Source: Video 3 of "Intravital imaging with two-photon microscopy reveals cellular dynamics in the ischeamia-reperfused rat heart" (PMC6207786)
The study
The authors open the chest of anaesthetised, ventilated rats, hold a small area of the front wall of the left ventricle against a coverglass with a suction stabiliser, and film the beating heart with a two-photon microscope, with and without ischaemia/reperfusion.

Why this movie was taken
It is part of the basic description of the heart without ischaemia, in a transgenic Lewis rat expressing GFP ubiquitously. Green is GFP, seen in the cardiac myocytes. Red is 70-kDa dextran conjugated with Texas Red, injected intravenously 10 min before imaging to monitor blood flow in the microvasculature. Single merged panel with black side borders. Acquired at 15 frames/s and played in real time; no clock is printed, and the file has repeated frames (about 101 distinct of 211). Scale bar 10 µm. The supplementary legend is shared with Video 2 (isolectin B4 endothelial stain); the 10 µm bar matches Video 3.

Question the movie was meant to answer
What can be seen of the myocytes and of the blood in the small vessels between them while the heart beats, and how does each move over time?

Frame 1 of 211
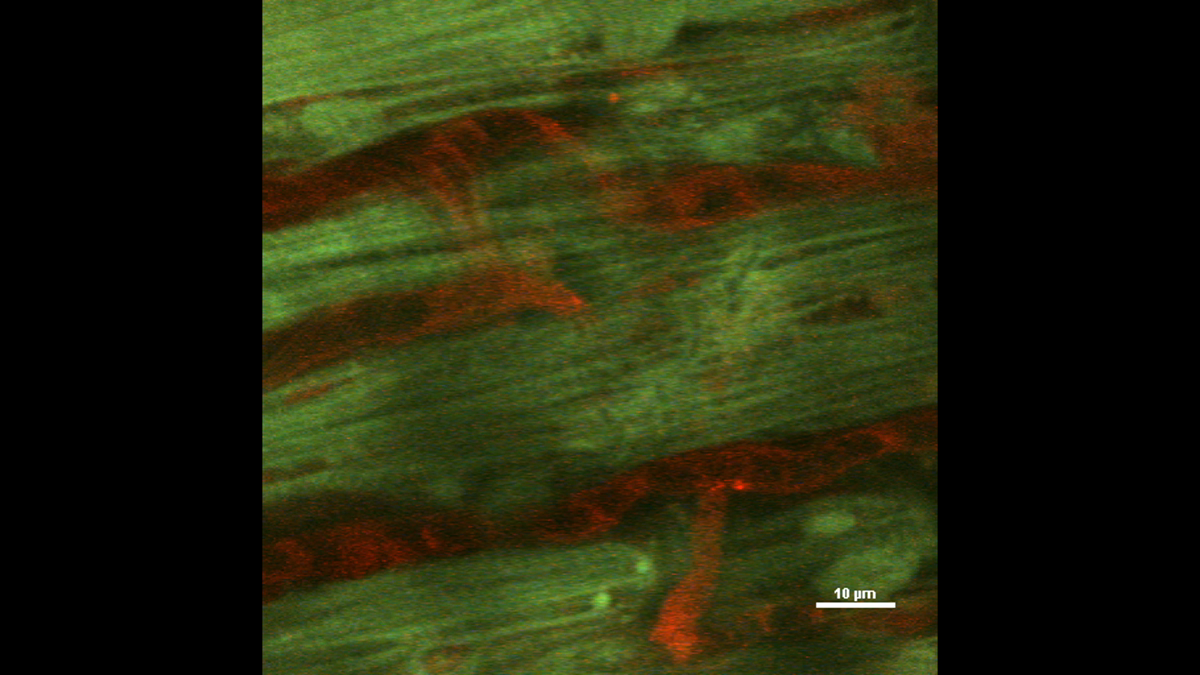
This is the working wall of the left ventricle, where contracting myocytes and the capillaries that feed them lie side by side. GFP fills the myocytes, which run as long, roughly parallel cells with fine lengthwise streaks, probably rows of myofibrils and mitochondria. Rounder, brighter bodies among them may be nuclei or non-muscle cells. Texas Red dextran, at 70 kDa, largely stays in plasma, so it outlines the lumens: vessels about 5–8 µm wide follow the myocytes, and oblique branches link or leave them. This layout keeps the diffusion path for oxygen short in a muscle that depends on continuous oxidative metabolism.

Red cells exclude the dextran, so the dark gaps and slanted bands within the lumens are probably erythrocytes passing in near single file, drawn out because they move while the laser scans. The vessels hold plasma tracer along their visible length, with no obvious leakage, as expected of perfused, non-ischaemic tissue.

Each beat should shorten the myocytes and squeeze the vessels between them. Most work in larger mammals finds that systole impedes coronary inflow, but a recent study in rats and mice found left coronary flow peaking in systole (PMC12949131), so the phase of any slowing here cannot be assumed. The movie can test how tissue motion and blood movement relate. One frame shows neither flow nor the phase of the beat; the clear myocyte edges suggest only that the tissue moved little during this scan.

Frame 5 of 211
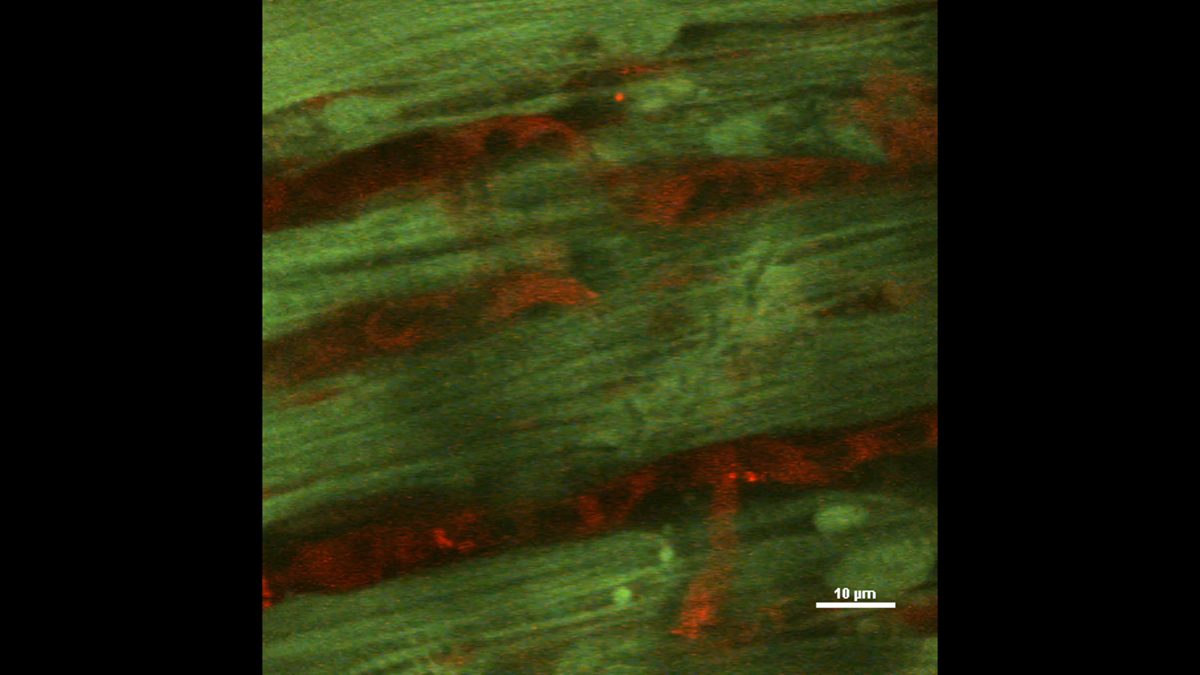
The wall keeps nearly still at first, then begins to slide along its fibres, while the blood in its capillaries keeps rearranging. In the upper capillary, the streaked bands give way to compact plasma patches around a rounded dark gap, probably one or more erythrocytes. The pattern differs in each new scan of the capillary, so these frames give no sign that flow has stopped; a rounded gap in place of a smear could mean slower cells, or only different cells caught at another moment.

In the last step the myocytes, their capillaries and the bright specks at the branch point all move the same way along the fibres, so this is mainly the wall carrying its vessels. Displacement is about 1–2.5 µm, largest in the lower myocytes and smallest near the top. Contraction could begin this way, but ventilation or motion during the line-by-line scan could also explain the unequal shift. The oblique branches fade, probably by leaving the focal plane, so I would not read this as vessel closure.

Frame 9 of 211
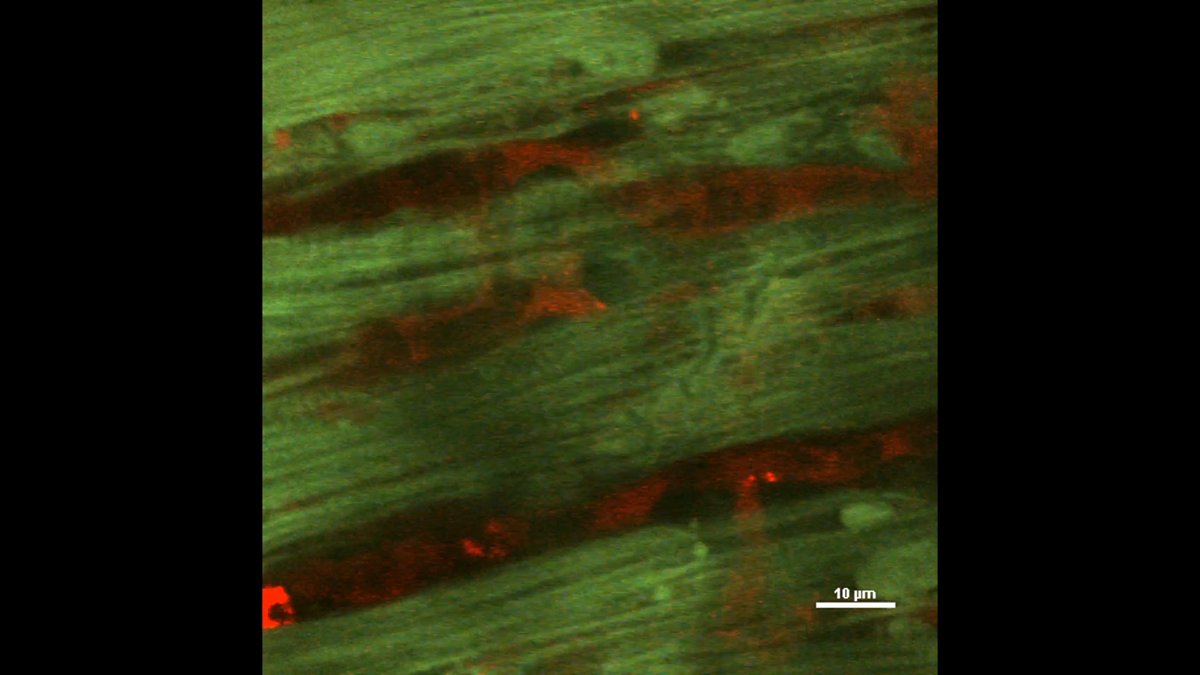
The myocardium keeps sliding along the direction of its fibres, and its upper part now also shifts across them, while blood rearranges inside its capillaries. Nuclei-like bodies and the branch-point specks move the same way by roughly 2.5–3.5 µm. The upper myocytes also move about 1–3 µm toward the lower ones, which hardly move across the fibres, so the wall may be deforming, though line scanning through a moving heart can mimic that. The lower side branch fades as a faint link appears between the upper two capillaries, which fits a change of depth.

Plasma and dark gaps change pattern faster than the vessel edges in all three main capillaries, so erythrocytes are probably still moving. Their direction is unclear because cells can travel far between scans. In the upper capillary, one plasma plug changes less than usual as the slide nears its full extent, a first hint that flow might slow there; a single pair of scans cannot establish it.

An intensely dextran-bright body with a dark core enters at the lower capillary's edge. It advances about as far as nearby specks, so the wall probably carries it; it could be a dextran-laden cell or an adherent aggregate.

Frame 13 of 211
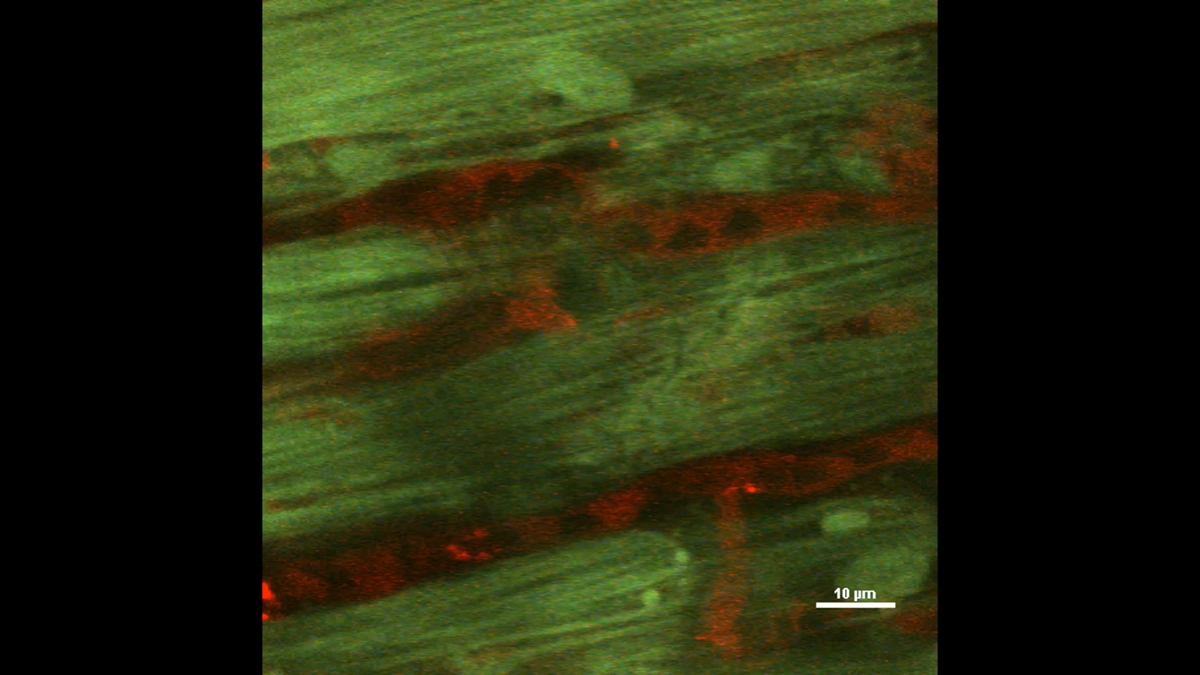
The wall now jumps across its fibres and recoils along them at once, so it follows a loop and does not retrace its slide. Myocytes, nuclei-like bodies and branch-point specks all move back about 2–3 µm along the fibres. The jump across them is brief, reaching the lower cells in one scan and the upper myocytes in the next, about 3 µm in each. Because each scan runs from the upper to the lower cells, these are probably neighbouring moments of one rapid movement, which also explains why the upper cells still look displaced when the lower ones have largely settled. A jump this abrupt would suit a contraction better than slow ventilation, but nothing here records either.

The dextran-bright body retreats by about the same distance as the specks, which strengthens the idea that it is held in the wall and not carried by flow. The side branch below regains plasma signal along its length as the link between the upper capillaries fades, supporting a depth change over vessel closure.

In the upper capillaries, the erythrocytes now probably appear as compact, rounded gaps spaced in plasma rather than long smears. The pattern changes from scan to scan, so I see no pause, and their direction remains unresolved.

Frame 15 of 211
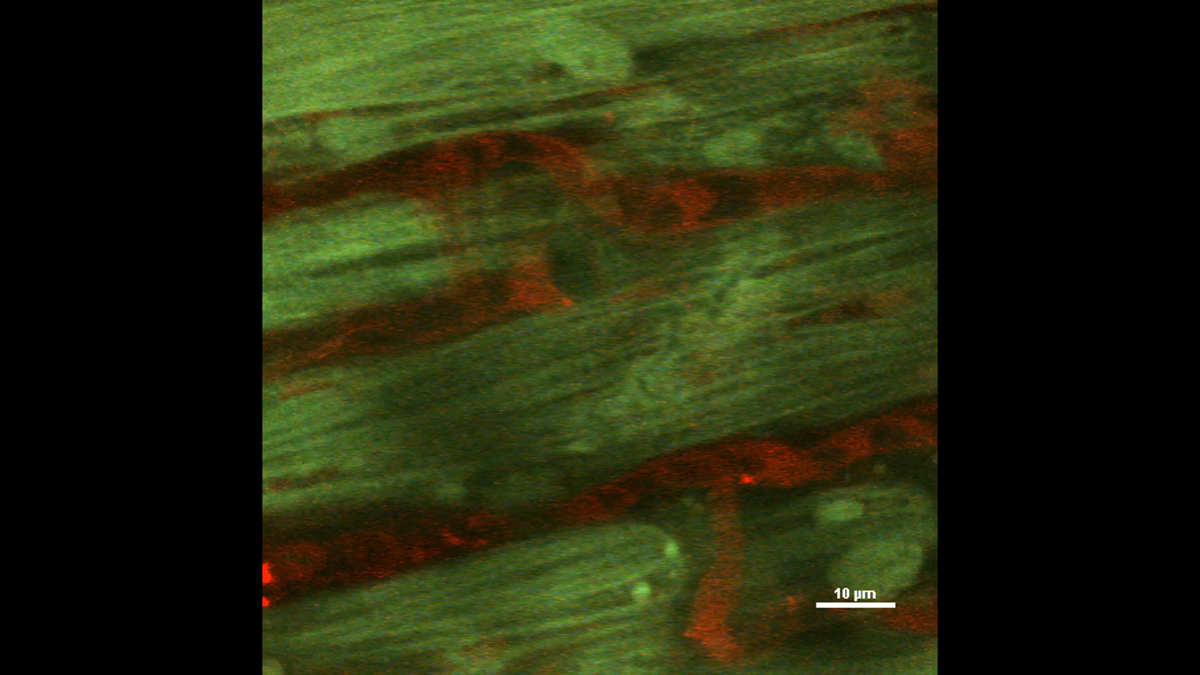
The wall completes its brief movement across the fibres and returns, with only about 1 µm or less of movement along them. Upper nuclei-like bodies and the middle capillary return by roughly 2.5–3.5 µm, but the lower branch-point specks by only about 1 µm. The lower cells had already returned most of the way in the scan before, so the rows need not have crowded together and spread apart: they probably made the same movement and were scanned at slightly different times. The whole excursion lasts only about 0.1 s, which suits a twitch and its relaxation, although the phase of the beat is not recorded.

The link between the two upper capillaries reappears as a continuous curved lumen while the lower side branch stays filled. These vessels therefore do not simply alternate with depth; the tissue probably tilts or deforms unevenly through the focal plane.

In the right-hand upper capillary, a plasma plug between broad dark gaps replaces the small rounded gaps, so erythrocytes have probably moved on or rearranged even as the wall recoils. A dextran-bright cluster in the lower capillary shifts about as far as nearby myocytes, suggesting it is held to the wall.

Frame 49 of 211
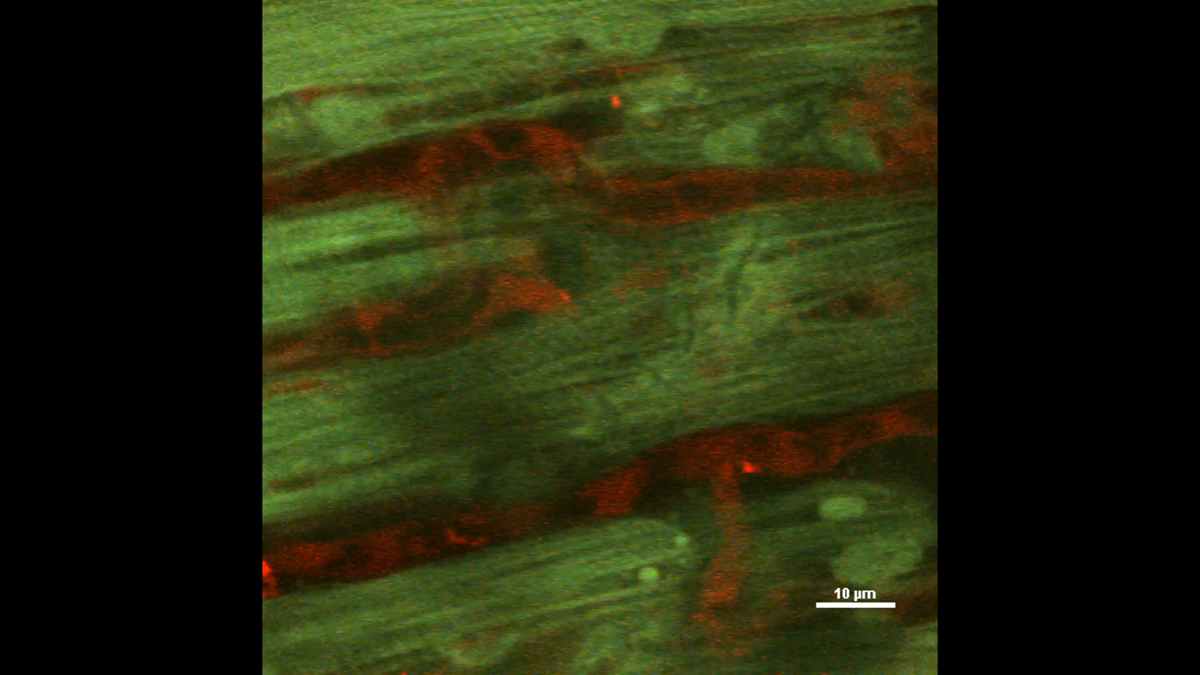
The wall comes back to almost the same arrangement after about two more loops, while its capillaries carry a different sequence of cells and plasma. Most myocytes and vessel edges lie within about 2 µm of their earlier places, with similar lumen widths and no obvious tracer leak. In the two left-hand capillaries, long dark gaps and narrow plasma bridges rearrange between scans, so perfusion probably continues with erythrocytes in short trains; their direction remains unresolved.

During the cycle, a lumen around the blunt end of a myocyte briefly joins these capillaries, then fades as the upper capillary's right-hand continuation returns. This suggests connected vessels shifting through the focal plane, probably with no change in flow path. The dextran-bright body at the lower capillary advances and retreats with the myocytes, strengthening the case that it is held in the wall.

The brief jump across the fibres recurs about every half second, once per slide and recoil. That is long for a rat beat, yet sparse sampling does not explain it: at 15 scans per second, only an impossible rate near 13 per second or more would masquerade as this rhythm. A slow heartbeat or fast ventilation remain; the abrupt jump favours the heartbeat.

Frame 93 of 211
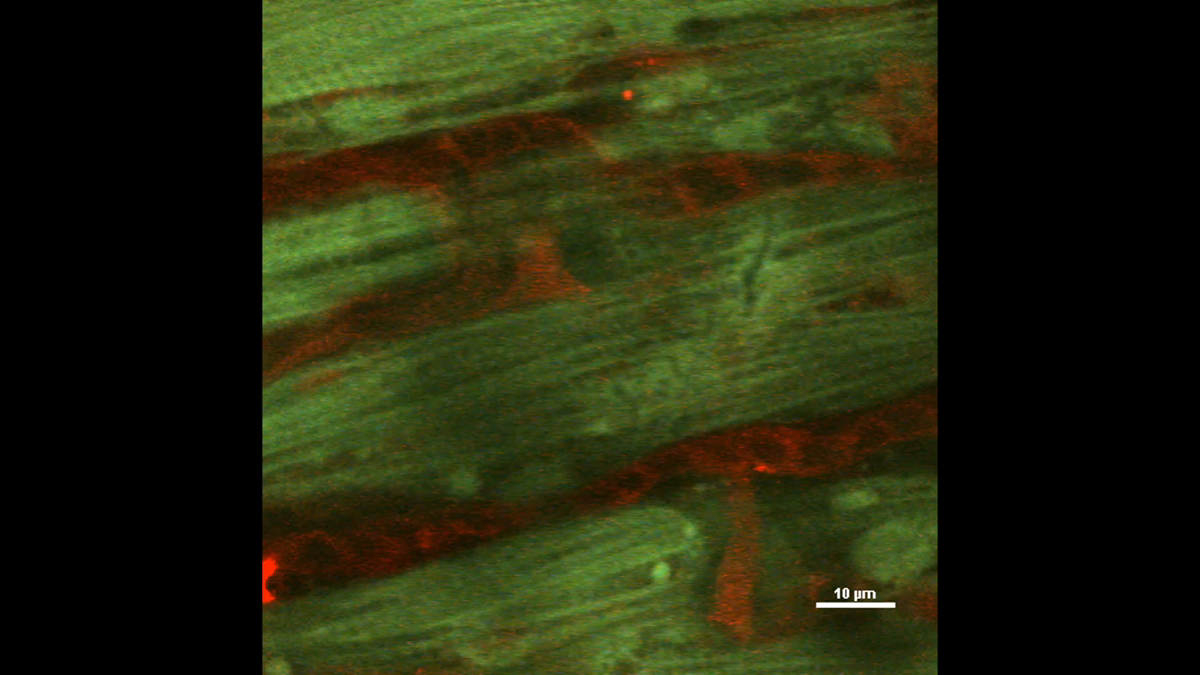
The wall keeps cycling and also creeps slowly: myocytes and capillaries return each time to within about 1–2 µm of their earlier places, a little further across the fibres and along them, with similar lumen widths and no tracer building up between cells. The main cycle runs unevenly: tissue slides along its fibres, almost holds at full excursion, jumps quickly across them, then returns. A second, slower rhythm is mixed in. Two rounded, GFP-positive bodies about 50 µm apart along the upper capillary move closer and farther by about 3 µm every 0.7–0.8 s, out of step with the main cycle. Heartbeat and ventilation would produce two such rhythms, as in mouse hearts (PMC6079295), but which is which is not recorded.

Blood is still being exchanged. The upper-left capillary now holds a row of rounded dark gaps split by thin plasma rims, probably erythrocytes packed closely. In its right-hand continuation, a plasma plug stays nearly in place during the hold, then gains a dark gap as the wall shifts. Flow may slow and resume with the cycle, though the vessel also changes depth.

The dextran-bright body re-enters with the same notched dark core, as a curved cluster farther along the lower capillary keeps its shape for several scans. Free-flowing material would probably have left, so both are likely held at the wall, perhaps as dextran-laden or adherent cells.

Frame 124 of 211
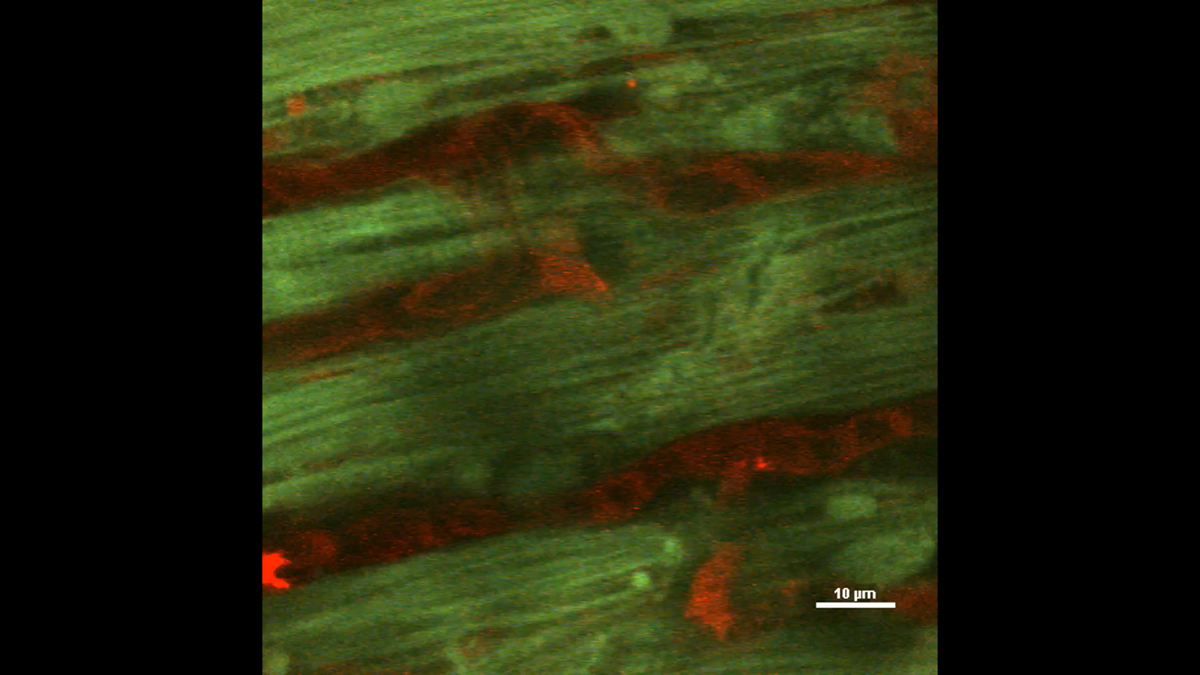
Blood in the upper-left capillary probably slows or briefly stops near full excursion in some cycles, then moves on. As the wall slides along its fibres to full excursion and begins to shift across them, a plasma plug beside a dark, probably erythrocyte-filled gap holds its place next to the blunt end of a myocyte for several scans, about 0.2 s. A shorter hold came at the same stage two cycles earlier. Between them the pattern changes almost every scan. The wall moves between these scans, so they are not repeats.

The lumen looks slightly narrower during the hold, so compression by the myocytes could raise resistance, but a change in depth could narrow it too, and the phase of the beat remains unknown.

The wall itself has crept about 1 µm further across its fibres, but lumens refill and no tracer collects between cells. The dextran-bright body has stayed at the lower capillary, following the nearby myocytes, so it is probably held there. In the last few scans the lower side branch opens a gap near its origin, from either tilt or blood cells.

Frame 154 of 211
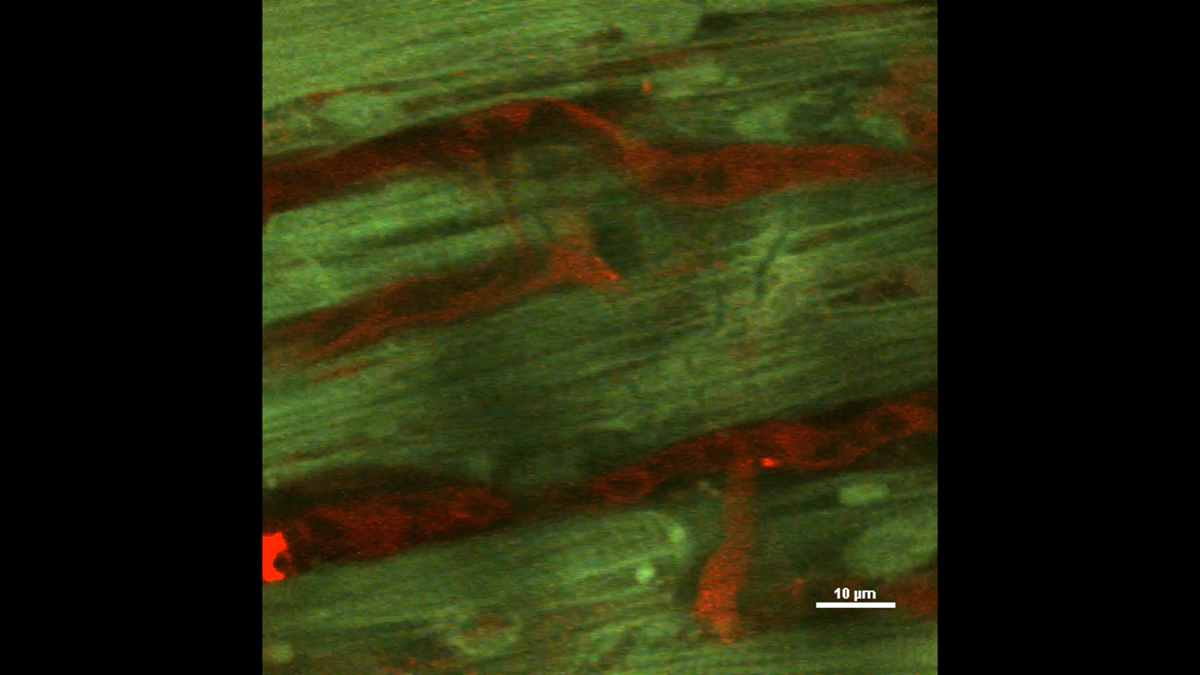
The upper-left myocytes now shift strongly relative to their neighbours while blood keeps being exchanged. The slower rhythm has roughly doubled: the two bodies about 50 µm apart along the upper capillary now draw together and separate by up to about 7 µm, out of step with the half-second cycle. Tissue is therefore stretched and compressed locally along its fibres, not only carried in bulk. Lung inflation pulling on the held patch could do this, as could uneven contraction; the movie cannot choose.

The lower side branch, interrupted near its origin before, refills within about 0.2 s and then holds plasma along its whole length at every stage of the next cycles. Tilt should reopen such a gap each time the wall returns to this position, so a passing blood cell now looks likelier.

Near full excursion, the dextran-bright body comes wholly into view: about 7 by 5.5 µm, notched by a dark core, against the lower side of its capillary. A thin curved streak farther along travels with it and with the myocytes, so both are probably held at the wall. Plasma patterns nearby still rearrange, so flow past the body is likely.

In the upper-left capillary, a plasma plug with a dark gap again lingers near full excursion, then gives way during return. This supports a recurring slowdown, though the lumen's link to its right-hand continuation also fades and returns, so depth changes contribute.

